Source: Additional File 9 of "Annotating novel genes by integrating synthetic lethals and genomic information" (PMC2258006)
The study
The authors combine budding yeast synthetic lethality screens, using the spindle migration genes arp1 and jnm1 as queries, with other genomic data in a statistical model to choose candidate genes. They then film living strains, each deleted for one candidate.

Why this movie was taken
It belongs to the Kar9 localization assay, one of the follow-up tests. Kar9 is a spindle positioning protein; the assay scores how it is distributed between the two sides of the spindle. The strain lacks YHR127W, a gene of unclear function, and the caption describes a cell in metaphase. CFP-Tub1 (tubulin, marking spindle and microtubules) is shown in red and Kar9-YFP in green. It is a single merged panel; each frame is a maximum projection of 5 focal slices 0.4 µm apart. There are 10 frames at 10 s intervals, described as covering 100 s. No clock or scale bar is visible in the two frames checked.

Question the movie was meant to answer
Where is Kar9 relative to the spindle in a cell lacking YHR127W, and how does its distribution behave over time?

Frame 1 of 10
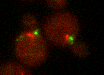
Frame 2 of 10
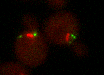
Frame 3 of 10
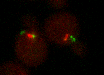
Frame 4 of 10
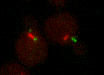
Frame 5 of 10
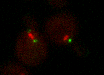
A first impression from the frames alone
The minor Kar9 pool sweeps along the cortex to the neck, and the Kar9-poor pole turns toward the bud. The frames show the weaker Kar9 focus moving stepwise from the mother cortex to the neck over frames 1-4. The spindle turns toward the mother-bud axis in frames 4-5 with that end leading, while the brighter Kar9 lies beyond the other, mother-facing end. Established work has the Kar9-rich pole, usually the old one, being drawn to the bud. I infer that a small Kar9 pool on the second pole can be mechanically effective, or that dynein or nuclear rotation turned the spindle. When the focus disappears in frame 6 the spindle swings back, so the timing suggests a link in one cell only.

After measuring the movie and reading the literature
Weaker Kar9 spot reaches neck; spindle turns
In one yeast cell lacking YHR127W, a weaker patch of the guiding protein Kar9 moves along the mother's edge to the bud neck while that end of the spindle briefly turns toward the bud and back; this fits known behaviour when Kar9 sits on both spindle ends, and cause was not shown.

What could not be tested comes first. Whether the weak Kar9 pool pulls the spindle needs faster imaging, a pole-age marker, and cells lacking the Kar9-Myo2 link or dynein. None exists here. The correlation test that could be run did not favour the weak pool in this cell.

In budding yeast, Kar9 links microtubule tips to the myosin Myo2, which carries them toward the bud. Usually one spindle pole holds most Kar9 and faces the bud. The first reader saw a weaker Kar9 focus travel to the neck, and the Kar9-poor pole turn toward the bud.

That is what the pixels show, once, in one cell. The weak focus moves from the mother's edge to the neck in frames 1-4, well above noise and without drift. Two independent fits show the spindle turning from about 20 to 50 degrees between frames 3 and 5 and swinging back in frame 6. The weak pool carries 22-63% of the bright focus's signal. The focus stays nearer the left pole in all five frames as the gap shrinks from 8.6 to 2.7 pixels, so I infer a shortening microtubule of that pole. An 8-pixel jump leaves its identity unproven, and in frame 6 it may merge rather than vanish.

Cause cannot be decided. In the focal cell, tilt follows the retreat of the bright focus (rho -0.90, p 0.07) at least as well as the arrival of the weak one (rho 0.80, p 0.14, five frames), and the bright focus moved first. One of four other Kar9 movies, tvp38-delta, repeats sweep, turn and reversal (rho 0.72, p 0.036, uncorrected). The she1-delta cell shows no such link (rho -0.23). Of five reliable large turns in eight spindles, two accompany a sweep and three, two of them in wild type, do not.

The source paper reports weakly perturbed Kar9 asymmetry in this strain (75.8% vs 83.8%, p = 7.4%) and plots classes in Figure 3A, not motion. Supplements S3, S16 and S18 are modelling plots.

The behaviour is already in print. PMC7895971 reports that with Kar9 on both poles either pole can be transiently directed to the neck, that intensity bias hardly matters, and that a small amount of Kar9 may suffice. PMC3983083 describes cortical sweeping to the neck and rotations followed by retractions. What remains is one attractive example in a new strain, with no evidence that loss of YHR127W matters.

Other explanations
1) Turn driven by loss of hold of the Kar9-rich pole, by dynein, or by random nuclear rotation, with the sweep coincidental or a consequence: about 40-45%. For: a check numbers above; large turns in WT and uba4-delta without a sweep. Against: same pairing and reversal in tvp38-delta.
2) Swept focus on a microtubule from the Kar9-rich pole: about 5-10%. For: astral microtubules barely visible. Against: nearer the left pole in 5 of 5 frames.
3) Different foci joined across the 8 px jump: about 10%. For: 10 s sampling. Against: one weak focus per frame in frames 2-5.
4) Noise, drift or bleaching: under 2%. Out-of-plane tilt may alter the size of the turn.

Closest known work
Nearest: PMC7895971 (opened). Same: Kar9 on both poles in many WT spindles (20 of 132 fluctuate); either pole can be transiently directed to the neck; intensity bias has little relation to alignment; 'even a small amount of Kar9 at one pole may be sufficient' for Myo2-directed transport. Differs: strain, known pole identity, population statistics. Left as new: only one illustrated event in a yhr127w-delta cell.
PMC3983083 (opened): microtubule tips move along the cortex to the neck by Kar9/Myo2; residual Kar9 at the mother-bound pole suggested to act; rotations toward the bud followed by retractions. Differs: tubulin only.
Liakopoulos et al. 2003 (not opened; cited there).

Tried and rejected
Drift, repeats and noise as causes. Turn as special to the sweep: rejected, 3 of 5 reliable large turns lack one. Weak focus as the best predictor of tilt: not supported in the focal cell or she1-delta, supported only in tvp38-delta. Right cell of the main movie: its three large steps are all foreshortened and not counted. Red tracing of the microtubule: faint, not decisive; no clear ridge in frame 1, 3 or 5. Search for YHR127W and spindles found nothing relevant. Cannot be run here: finer time sampling, pole-age marker, myo2 or dyn1 mutants.

